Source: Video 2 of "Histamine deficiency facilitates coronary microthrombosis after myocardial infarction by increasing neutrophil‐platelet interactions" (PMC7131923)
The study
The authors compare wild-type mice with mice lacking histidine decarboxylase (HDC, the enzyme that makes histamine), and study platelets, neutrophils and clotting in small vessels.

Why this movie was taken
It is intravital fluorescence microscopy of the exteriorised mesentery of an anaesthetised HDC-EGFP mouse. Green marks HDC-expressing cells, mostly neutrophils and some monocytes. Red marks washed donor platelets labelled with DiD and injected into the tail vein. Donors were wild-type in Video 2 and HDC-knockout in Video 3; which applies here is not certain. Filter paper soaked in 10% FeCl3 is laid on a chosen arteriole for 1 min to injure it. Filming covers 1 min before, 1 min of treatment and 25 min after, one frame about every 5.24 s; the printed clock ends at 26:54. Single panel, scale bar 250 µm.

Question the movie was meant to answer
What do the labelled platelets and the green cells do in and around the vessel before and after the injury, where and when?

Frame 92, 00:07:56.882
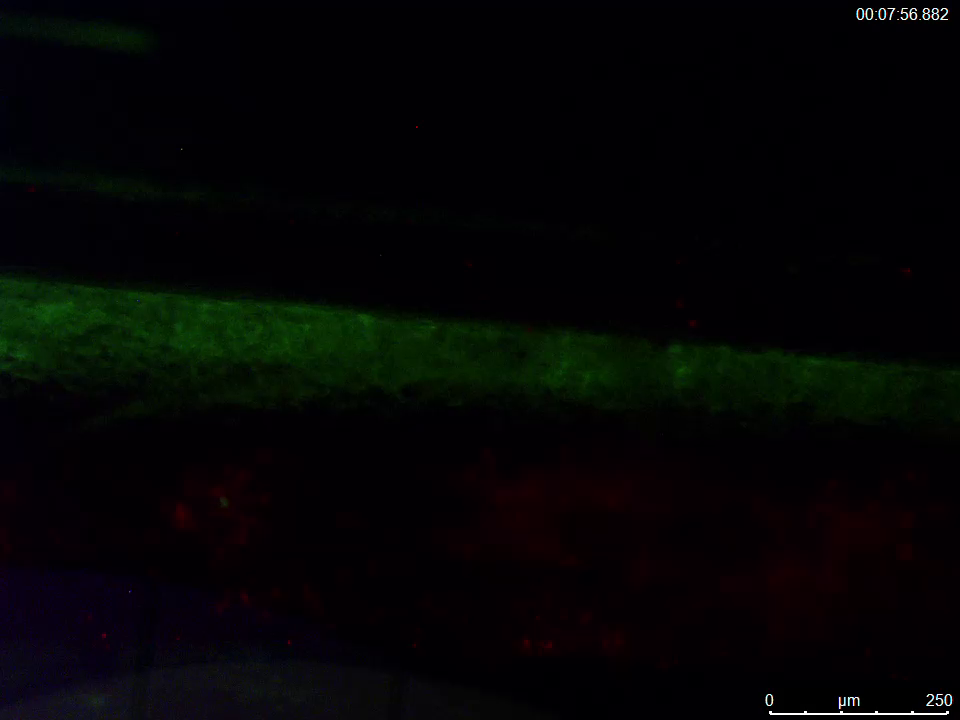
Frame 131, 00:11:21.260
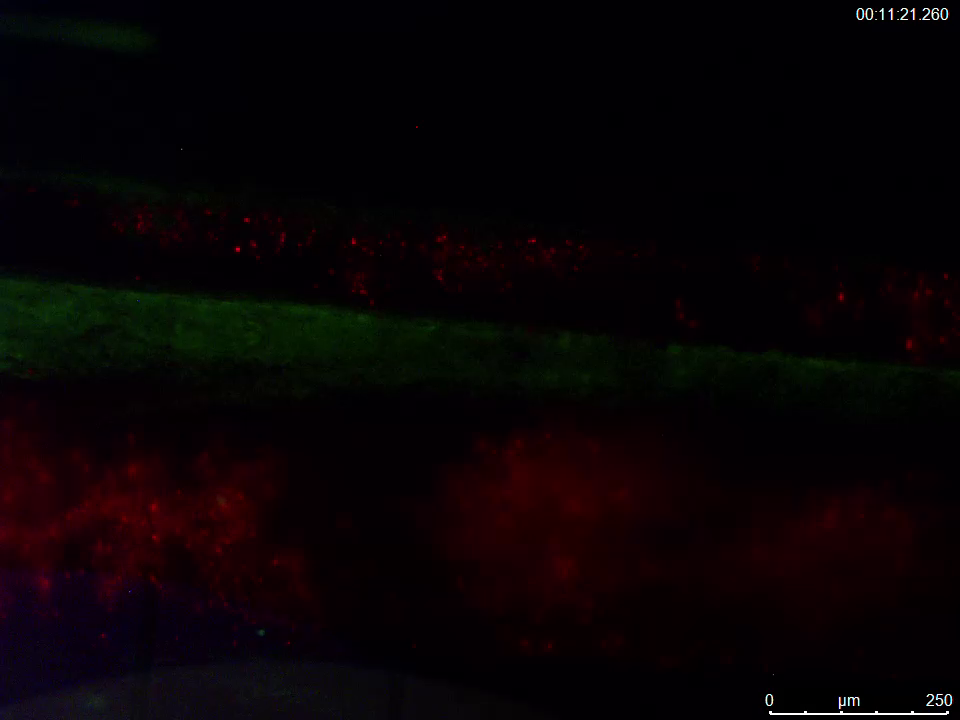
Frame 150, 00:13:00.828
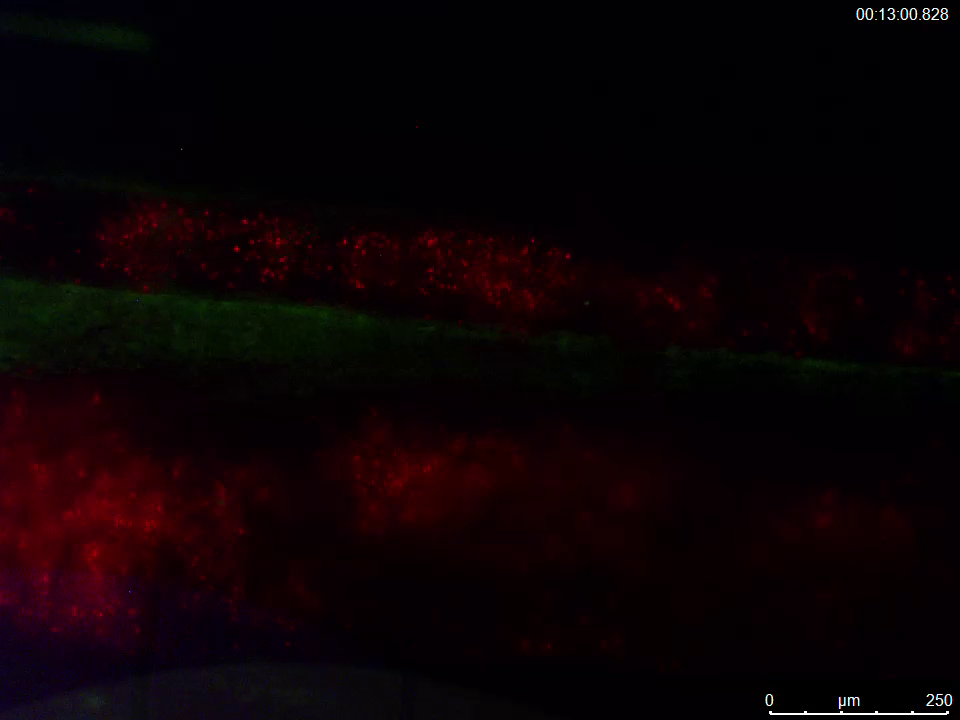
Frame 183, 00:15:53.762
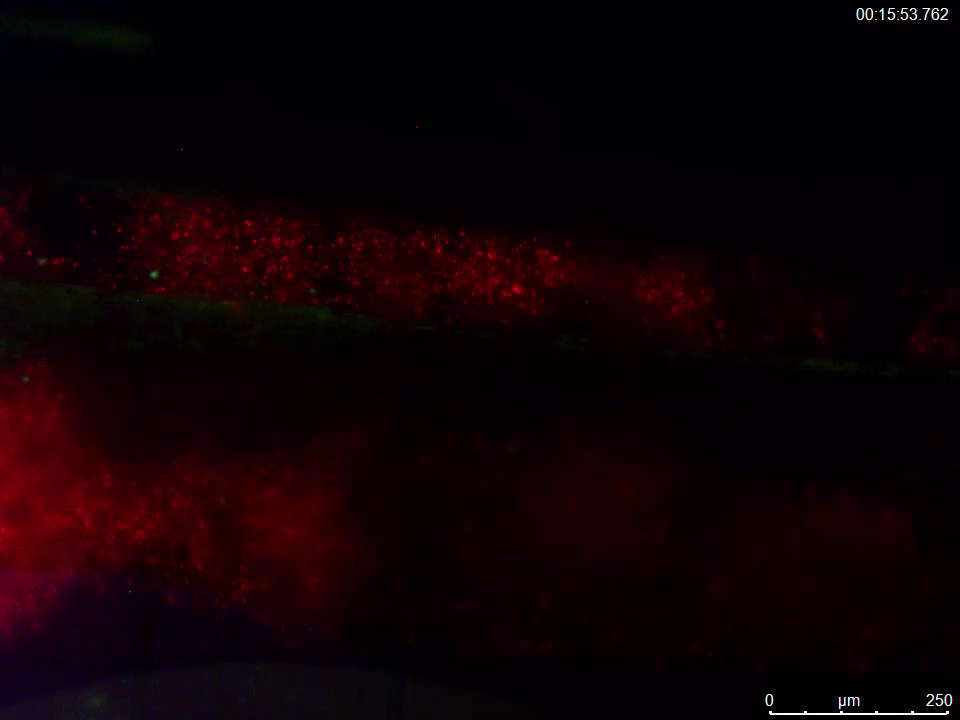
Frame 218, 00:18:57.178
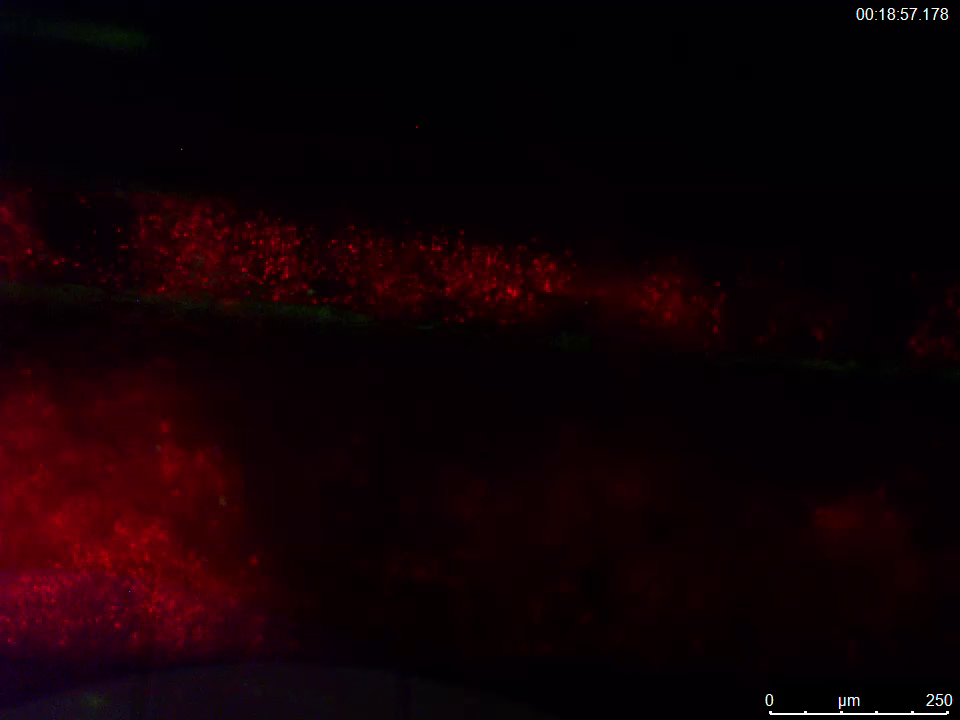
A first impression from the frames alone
Arteriolar plug creeps, springs back within one frame, then stops moving. Frames (notes): the plug creeps at about 0.2 µm/s until 14:51. By 14:56 it has jumped back about 7 µm in its middle and about 17 µm toward its far end, while the fixed body over the venule stays still. It then fills in and holds its place to the end. The displacement is graded along the plug, so it is a deformation and not a stage shift. Inference: this may be elastic recoil when the pressure pushing the plug collapses, which would time functional occlusion without a flow tracer. A sudden clot contraction or a local wall twitch could also do it. A mechanical signature of this kind is not usually scored in FeCl3 movies.

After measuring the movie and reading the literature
Clot in small artery suddenly stretches, then re-shortens
In one injured small artery, a platelet clot shortens from both ends for about two minutes, is stretched suddenly once, probably downstream, while its lower wall moves little, then slowly shortens again; the cause is untested and the jump does not clearly mark the moment flow stopped.

What is missing comes first: there is no flow tracer, no fibrin or myosin test, and the upper wall cannot be tracked. Flow direction, contraction and the cause of the jump are therefore inferred.

The jump itself is real: one event in one plug. Between frames 171 and 172 (14:51 to 14:56) the arteriole plug shifts right by about 2 µm near x=235, growing to about 18 µm at x=670. Axial strain is +2.1% in that three-frame step; 31 late steps never exceed 0.13%. Eight of nine lower-wall sites could be matched and none makes the plug's jump, though three beside its far part read 1.1-1.6 px to the right. Venule clumps continue leftward unbroken. The codec refreshes every third frame, including 172, so the timing is one to three frames.

The motion around it differs from the first account. Before the jump the plug shortens from both ends about a still point near x=225, in slowing bursts. Afterwards the upstream end shifts again and the far part shortens slowly until about frame 214; only then is the plug still.

The recoil reading is not supported. Three slow green tracks on the left side move right, and the paired venule runs left, so arteriole flow is probably left to right and the stretch downstream. Losing the driving pressure should instead relax the plug upstream. About 16 frames later one bright cell appears to move 89 µm along the upstream plug, and red signal rises until about frame 190. Evidence the other way must be stated: red spots at the right edge drift left before the jump, one green body in the plug drifts left later, red rises about 4% in the venule too, and no cell was seen passing the far end.

In s004, five rightward episodes occur with cells still rolling later; s002 shows none of that size. In 1 of 2 other movies, then, similar steps come without arrest.

I favour a contracting, partly anchored plug stretched downstream, at about 50%, with a wall or tone change next (22%). Figs 1 and 6, the text by keyword and the part of the supplement returned report no plug movement. The nearest paper opened, PMC7596481, shows in vitro clots shrinking more downstream, at 4-8 µm/min; flow deformation of clots in vivo is described in PMC10771506. What is left as new is the abrupt stretch in a live arteriole, seen in 2 of 3 vessels, cause unknown. Flow tracers, faster imaging and a myosin inhibitor would decide it.

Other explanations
(a) Recoil on pressure collapse, timing occlusion (the reader's idea): about 13%. For: quick, partly reversing, graded, followed by slowing; leftward red spots at the far end would fit right-to-left flow. Against: prior motion was two-ended shortening; green tracks indicate left-to-right flow; a cell appears to move along the upstream plug 16-17 frames later; in s004 5 episodes occur with cells still rolling later. Flow past the far end was not tested.

(b) Sudden clot contraction: about 5%. Against: the step is extension, +2.1%. Contraction fits the creep only.

(c) Wall twitch, tone change or tissue movement: about 22%. For: the lumen fills at 172; the plug's upper part at x=480-540 moves up 1.5-2.7 px; three wall sites read slightly right. Against: the wall shift is at most about a quarter of the plug's at x=430-540 for the full-height match and a tenth beyond. Upper wall untested.

(d) Focus change or codec refresh: about 10%. For: 172 is a refresh frame; red rises slightly outside too. Against: a graded 2-18 µm shift; the 31 late refresh steps show at most 0.13% strain; venule motion is continuous. The refresh step 154-157 also moved strongly (leftward), so refreshes do gather motion from 1-3 frames.

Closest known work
Nearest, PMC7596481 (opened by keyword): van Rooij 2020, in vitro. Occlusive thrombi shrink more on the downstream side, parts move a bit upstream, at 4-8 µm/min; it cites Muthard and Diamond at about 6 downstream and 3 upstream µm/min (that paper not opened). Same: uneven convergence. Here about 17 µm/min (x=555) against 6 (x=115) before the jump, and 2-5 afterwards; the match depends on the inferred flow direction. Left as new: the setting (live arteriole) and the sudden stretch, not reported in the passages read.

PMC10771506 (opened by keyword): in vivo laser-injury clots; growth, contraction, flow deformation and embolization on different time scales. Differs: outlines, no platelet tracking within a FeCl3 plug.

PMC5576334 (opened by keyword): FeCl3 carotid thrombi, detached pieces counted. Differs: loss of pieces, not stretch.

PMC10877441 (abstract only): contractility stabilises the hemostatic plug.

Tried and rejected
Stage shift: rejected by wall and venule tracking. Duplicate or spliced frame: no repeat; refresh period of 3 noted. The green reference patch at top left and the wide wall boxes gave unreliable matches and were replaced by narrow wall boxes; the reader's fixed body over the venule was not tracked by itself. The transient-spot search in frames 28-171 was mostly refresh flicker and attached platelets, and gave the leftward far-end spots reported as counter-evidence. Windows at x=610-720 before frame 160 matched poorly. Output for single frames 136-160 was cut off, so whether the earlier bursts were single-frame steps is unsettled.

